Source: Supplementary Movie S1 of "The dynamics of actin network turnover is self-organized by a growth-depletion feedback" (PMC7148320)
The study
The authors rebuild actin networks from purified proteins, without cells, on agarose beads (about 60 µm across on average) carrying the actin nucleator and elongator formin (mDia1), and test how cofilin, which binds and severs actin filaments, affects growth and turnover.

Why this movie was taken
It follows actin and cofilin around a formin-coated bead over time. Actin (Atto 488-labelled monomers) is magenta; mCherry-cofilin is green. The text cites this movie for 2 µM cofilin; the mixture also contains profilin, capping protein, the nucleotide exchange factor CAP1, ATP and 5 µM actin. Single-panel confocal view, 16 frames; printed clock in minutes:seconds, 00:00 to 56:15. The bead may drift in z. No scale bar.

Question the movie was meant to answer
Where are actin and cofilin found relative to the bead surface, and does this change over about an hour?

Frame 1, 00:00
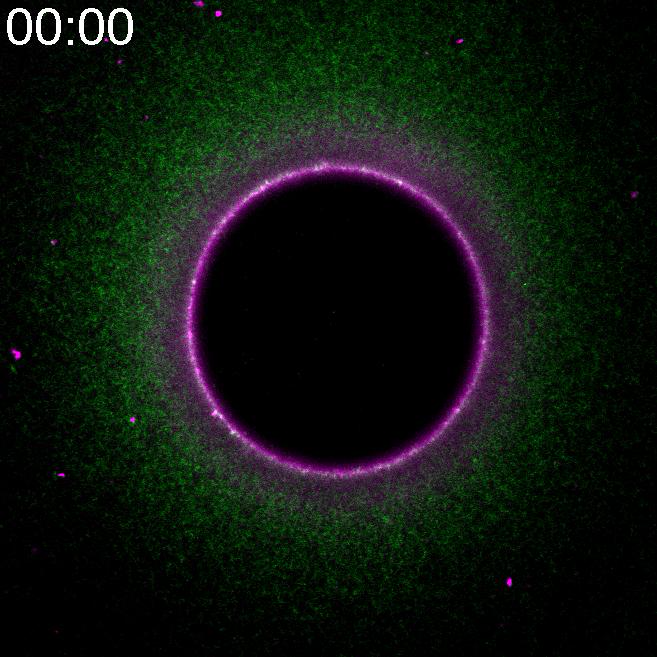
This is a cell-free actin turnover system. mDia1 formin on the agarose bead nucleates filaments and stays on their barbed ends, adding profilin-actin at the surface so that older filament segments are pushed outward. Those segments hydrolyse ATP and release phosphate, and cofilin is known to prefer the resulting ADP-actin, which it binds cooperatively and severs. Capping protein should block free barbed ends created by severing, while CAP1 and profilin help return released ADP-actin to the polymerizable ATP-bound pool. The experiment asks whether cofilin is kept away from the newest actin, and whether that arrangement lasts for an hour.

Assembly is already under way at clock zero. Actin is concentrated in a thin, nearly continuous rim at the bead surface, where formin sits, with a fainter actin halo beyond it. Cofilin dominates in a much broader shell outside that halo, fading with distance, as expected if it decorates aged filaments; part of the fading could reflect uneven illumination. The separation is incomplete, since pale patches on the rim show some cofilin signal coinciding with actin. The bead interior is largely empty of both proteins. Scattered actin specks away from the bead are probably aggregates or detached clusters. One frame cannot show growth or turnover.

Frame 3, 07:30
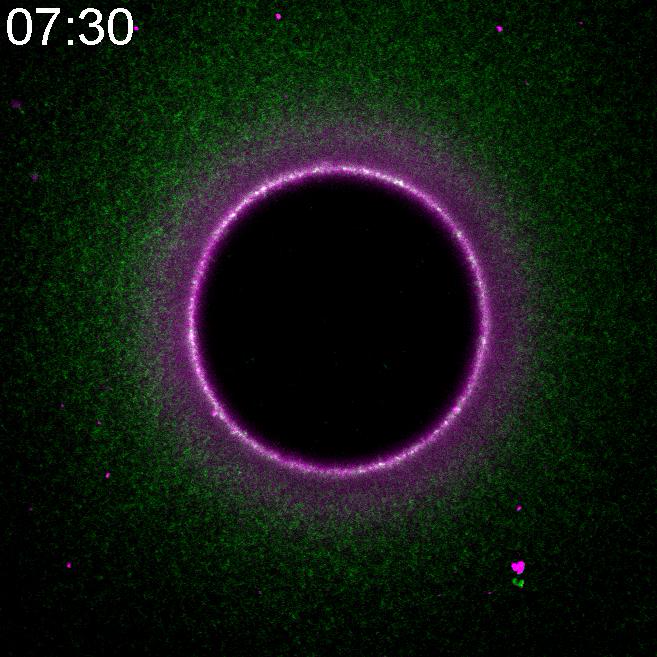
The network keeps assembling and spreading outward, and the zone where actin dominates over cofilin widens. The actin halo beyond the formin-rich rim is visibly broader at 03:45 and again at 07:30, while cofilin extends farther into the surroundings and looks weaker close to the bead. The bead's outline hardly changes, so z-drift is unlikely to explain this. Formin is probably still feeding new filament segments outward. The boundary between the zones would then mark how far a segment travels before it ages and cofilin loads onto it. Its outward shift could mean faster outward transport, or growing polymer sharing a limited cofilin supply (2 µM against 5 µM actin); mCherry bleaching could also contribute.

Cofilin is still not excluded from the surface: pale spots on the rim are more numerous, suggesting local cofilin binding to some actin retained there. Severing and subunit recycling cannot be seen directly, so turnover remains an inference.

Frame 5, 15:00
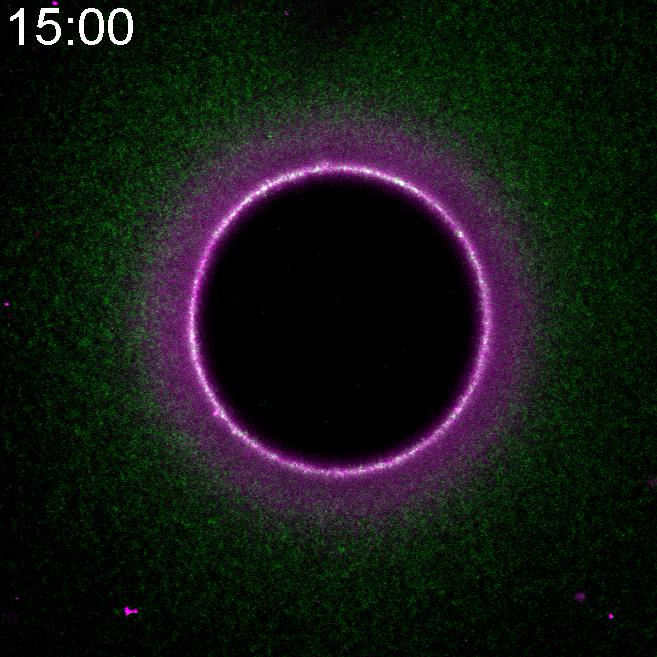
Actin is now mainly thickening the network it has already laid down, while cofilin builds up at the bead surface. Between 07:30 and 15:00 the halo becomes denser and more even all around the bead, while its outer edge moves out only modestly. Formin at the surface is probably still supplying filaments, and the slower spread would fit cofilin-assisted disassembly starting to offset growth at the periphery. A shrinking pool of polymerizable actin could also slow it.

Cofilin remains the dominant signal outside this zone, but it weakens there and in the halo. On the rim it instead brightens by roughly a sixth, with the bead outline almost the same at both times. Uniform mCherry bleaching would have dimmed both places, so cofilin is probably redistributing toward the surface. Much of the rim's patchy pattern keeps its position, although individual spots drop out at 11:15 when the bead outline is slightly smaller. The fixed pattern suggests actin–cofilin clusters held on the bead, or adsorbed protein, rather than segments moving outward with growth.

A diffuse actin plume joined to the halo at 11:15 carries no extra cofilin and is gone by 15:00. Drifting material is more likely than steady growth, though a brief outburst of undecorated network is possible. Where it had pointed, the outer cofilin is abruptly dimmer at 15:00.

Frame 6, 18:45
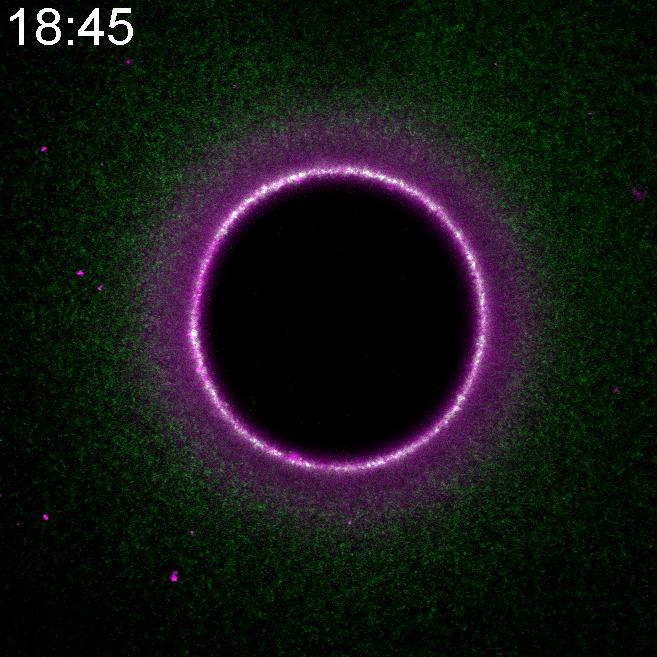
The actin network looks close to a balance between formin-driven growth and loss at its edge. The actin-dominated halo keeps nearly the same reach and evenness, and cofilin still dominates only beyond it, through a mixed border. That fits outer segments being lost about as fast as new ones arrive, but a stalled network low on polymerizable actin would look the same, because a constant size does not show flux.

On the bead surface, actin and cofilin now overlap in a paler, somewhat broader rim. The bead's outline has shrunk slightly and its inner edge is more blurred, as expected if z-drift moved the section off the equator, so the extra width is probably focus. The extra brightness is not: at 11:15 the outline was nearly the same size, and since then rim cofilin has risen by about a fifth while rim actin has risen by only about a twentieth. Cofilin is therefore loading onto the surface while it dims in the halo and beyond.

The rim's fine pattern now resembles that at 11:15 more closely than that at 15:00. Surface patches of actin and cofilin seem to come and go with the imaged plane while staying attached to a bead that does not rotate.

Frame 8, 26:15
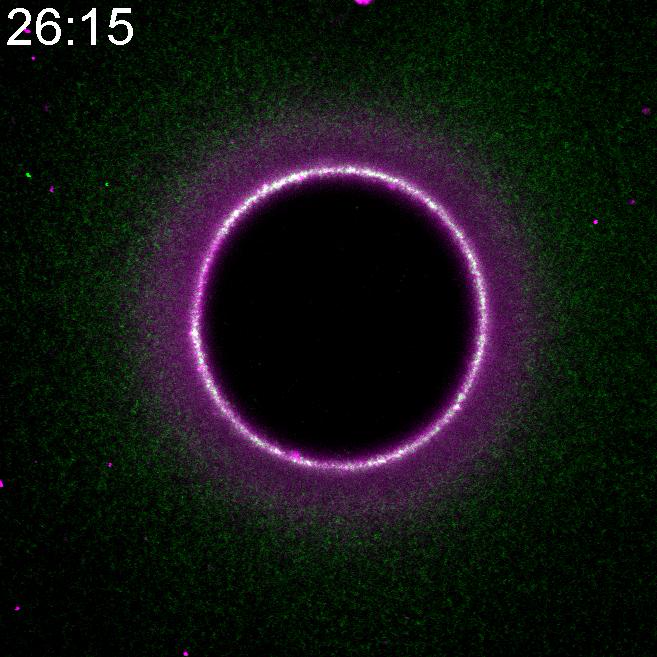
The actin network keeps its near-balance while cofilin builds up further on the actin held at the bead surface. The actin halo keeps the same reach and density, so any filament segments formin still adds are roughly matched by losses, or both have slowed. Cofilin still dominates only beyond the halo, and it dims both there and within the halo. The actin-dominated zone therefore widens a little through loss of cofilin signal, not through further spread of actin.

The rim becomes paler and more continuous, as cofilin there rises by about an eighth and actin hardly changes. The bead's outline is essentially unchanged over this interval, so z-drift does not explain this, and uniform mCherry bleaching would work against it. My guess is that some surface actin stays long enough to age and bind cofilin, perhaps on filaments that have stopped elongating. Cofilin adsorbing to the coated bead would look similar. The pattern is therefore not a simple gradient from cofilin-free new actin to cofilin-rich old actin: cofilin is high on the rim, low in the halo and dominant again outside.

An actin-rich clump on the rim seen at 15:00 is visible again at 22:30, when the bead outline briefly widens, after being absent at 18:45. It had left the imaged plane, not the bead.

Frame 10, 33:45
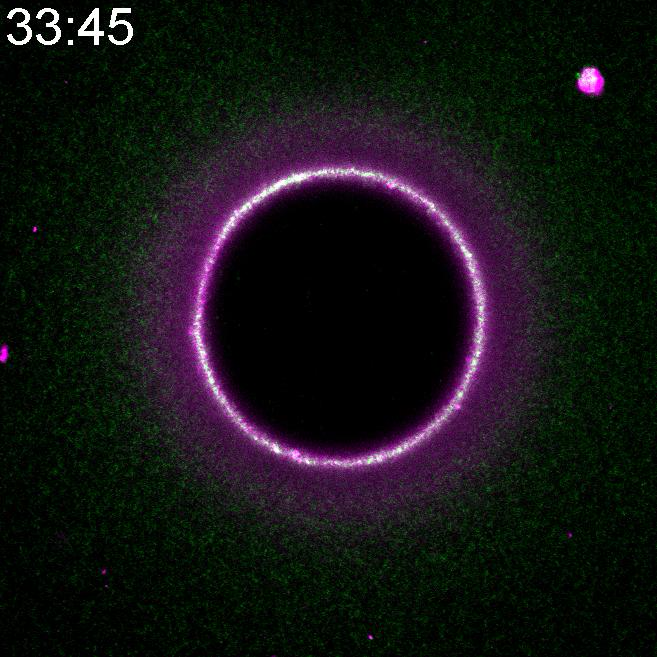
The actin network remains near a balance, and cofilin keeps the same three-zone arrangement: strong on the rim, weak in the halo and dominant outside. The halo's reach barely changes, so any segments formin still adds are being offset by loss, or assembly has largely slowed. Cofilin outside the halo dims a little further, which bleaching or redistribution could explain.

Actin and cofilin still overlap along the rim, which looks broader by 33:45. The bead outline also shrinks slightly and its inner edge blurs, so a shift in the imaged plane probably accounts for the broadening. Cofilin on the rim nevertheless creeps up slightly relative to actin, so loading may be continuing more slowly; this step alone is too small to be sure. A small actin-rich clump keeps its place on the rim throughout, showing that some surface actin is not carried outward. It stays actin-dominated, so retention alone may not be enough for strong cofilin binding.

The round body carrying actin and some cofilin drifted in from outside and is probably an aggregate or small bead fragment, not shed network.

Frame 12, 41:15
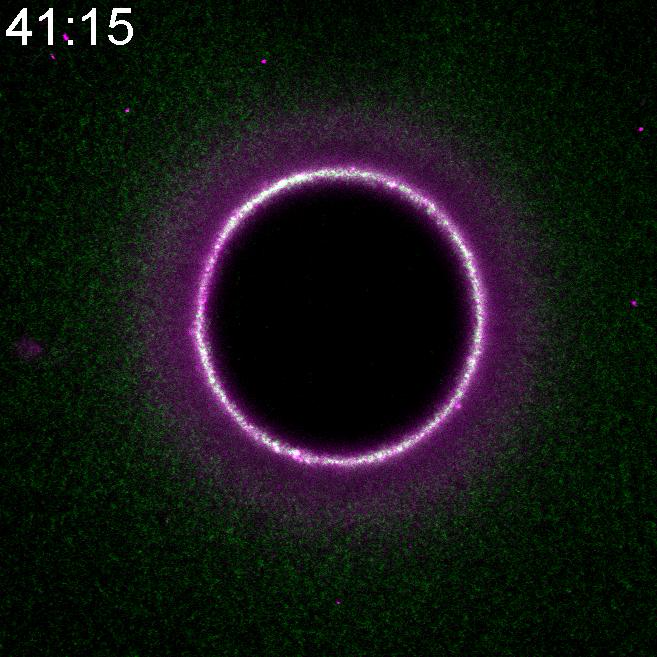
The actin network holds its near-balance, and cofilin keeps its three-zone pattern while still loading slowly onto the rim. The actin halo keeps essentially the same reach and density, so formin-driven addition and loss remain matched, or both have largely stopped. Steady size alone cannot tell these apart; photobleaching recovery or a pulse of differently labelled actin could.

Cofilin overlaps actin along the rim throughout, and its signal there gains several percent more while rim actin barely changes, so accumulation has slowed but not stopped. The rim sharpens at 37:30 and broadens again by 41:15 as the bead outline shrinks slightly, which supports small focus shifts as the cause of the width changes. The actin-rich clump stays on the rim, so that actin is still held at the surface.

Outside the halo the long decline of cofilin has turned into a slight rise, most evident far from the bead; steady bleaching alone would not do that. This cofilin spreads well beyond the halo with little matching actin, so some may be soluble. Yet it still peaks just outside the halo and falls with distance, whereas freely soluble cofilin should be nearly even. Sparse, heavily decorated filaments or shed fragments would fit, though I cannot separate them from soluble protein here.

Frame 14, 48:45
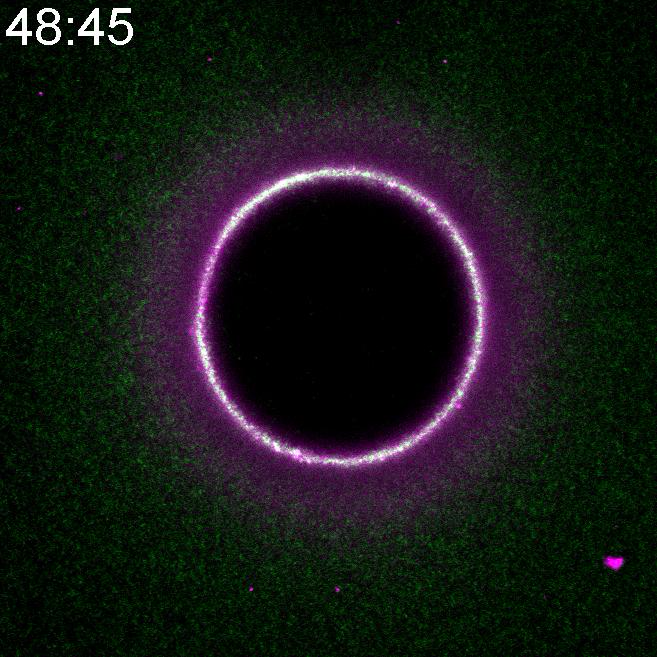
The actin network stays near its plateau: the halo keeps the same reach and density, and the three cofilin zones persist. Whatever formin still adds is offset by loss, or both processes have nearly stopped. Cofilin outside the halo goes on brightening, by about a tenth, and most clearly far from the bead. The earlier decline was therefore not just steady bleaching; the cloud is becoming flatter and wider, as released or fragment-bound cofilin spreading outward might do.

Cofilin still overlaps actin all along the rim and rises there by several percent more, while rim actin is unchanged. Simple spillover from bright Atto 488-actin would have followed actin, so it does not explain this rise. The bright actin body that appears far from the bead at 48:45, probably a drifting aggregate, shows almost no cofilin signal. I would not draw a binding conclusion from it, because loose particles can move between the two channel exposures.

The actin-rich clump remains on the rim beside cofilin-rich patches that were already there, so cofilin enrichment on retained surface actin is patchy and stable. Local differences in filament age or accessibility could explain this, but that is a guess.

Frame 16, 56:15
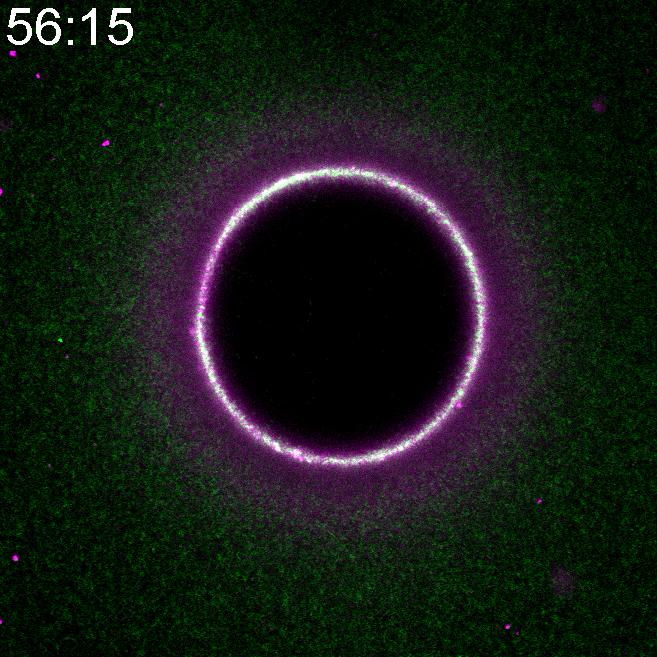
The actin network ends the hour on its plateau: the halo keeps its reach and density, and cofilin remains strong on the rim, weak in the halo and dominant outside. If formin is still adding segments, losses match them; otherwise both have nearly stopped, and this movie cannot say which.

Cofilin signal now rises in all three zones, most strongly far from the bead, while actin on the rim and in the halo hardly changes. Surface loading may be continuing, but a rise everywhere could also mean more cofilin entering this field, or a change in imaging depth or detection, so the last step on the rim is weaker evidence for binding than the earlier ones. The rim is thinner at 52:30, when the bead outline is slightly larger, and broadens again by 56:15, so a small focus shift explains its width. The actin-rich clump and the brighter patches beside it stay put.

Actin specks keep drifting through the surroundings, probably aggregates, though shed fragments cannot be excluded. A cofilin-only particle at 52:30 lies beside an actin-only one of similar shape; it is most likely one body that moved between the two exposures. Such particles therefore do not show that cofilin collects without actin, and adsorption to the bead remains an open but untested source of some rim signal.

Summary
In this cell-free system, formin on the bead should assemble profilin-actin at filament barbed ends and push older segments outward. Those segments age to ADP-actin, which cofilin prefers to bind and sever, while profilin and CAP1 help recycle the subunits.

At 00:00 actin already forms a thin surface rim with a faint halo, and cofilin dominates a broad outer cloud. By 07:30 the actin halo has widened, and by 15:00 it is denser. From about 18:45 it is near a plateau, with slight thinning close to the bead and a faint outer skirt that slowly gains signal. Cofilin on the rim rises throughout: it roughly doubles by 26:15 and gains about another third by 56:15, far more than rim actin. In the halo and outside, cofilin weakens after 03:45 until about 30:00–34:00. Outside it then recovers, so the cloud ends flatter and wider; in the halo it recovers only slightly. The plateau could be balanced growth and loss or a stalled network. In other reconstituted networks, ADF/cofilin can set a steady length by matching disassembly to growth (PMC6417862), and CAP-driven recycling can sustain turnover for hours (PMC10152149). This movie does not show flux, severing or recycling directly.

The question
The movie answers partly. Actin is densest at the bead surface throughout, with a halo that expands mainly between 00:00 and 15:00 and then keeps nearly the same reach. Cofilin lies mostly outside the halo at 00:00, with patches on the rim. By 26:15 it coincides with actin around most of the rim, stays relatively weak in the halo and dominates outside; 41:15 and 56:15 show the same arrangement. The actin-dominated zone about doubles in width by 41:15, first because actin spreads and later because cofilin there dims. So the locations change most in the first half hour, while rim loading continues more slowly. Times with matching bead outlines show the loading too, so focus shifts alone do not explain it. Displayed intensities cannot give cofilin per actin, the brightest rim pixels are saturated, and there is no cofilin-free bead, so binding to filaments and its effect on turnover remain unresolved.

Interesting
Cofilin becomes strong on the rim, where formin should be making the youngest actin. Retained filaments may age there, or cofilin may adsorb to the bead. The rim's patches keep their positions from one time point to the next, on a bead that does not rotate, which fits retained material or fixed formin patches. I am confident of the overlap, but not of its cause. Formin beads without actin, a non-binding cofilin mutant and z-stacks would separate these.

Cofilin loading on the rim is uneven: one arc stays actin-dominated beside a strongly cofilin-rich arc at 26:15, 41:15 and 56:15, although actin is similarly bright in both. This could reflect patchy formin or long-lived surface filaments. I am moderately confident, since bead tilt or focus could contribute. Labelled formin and photobleaching of each arc would test it.

The cofilin cloud, initially concentrated around the bead and denser on one side, becomes more even by 56:15. Fixed uneven illumination or steady bleaching cannot explain a fall followed by a rise. Nor is the cloud likely to be only soluble protein: it peaks just outside the halo, and in the study's cofilin-only movie bright shells build up around beads while the signal between them falls by more than half. Decorated filaments may be releasing cofilin or fragments outward. Confidence is low to moderate. Separate-channel radial profiles with constant settings, an inert mCherry control and fluorescence correlation spectroscopy would help.

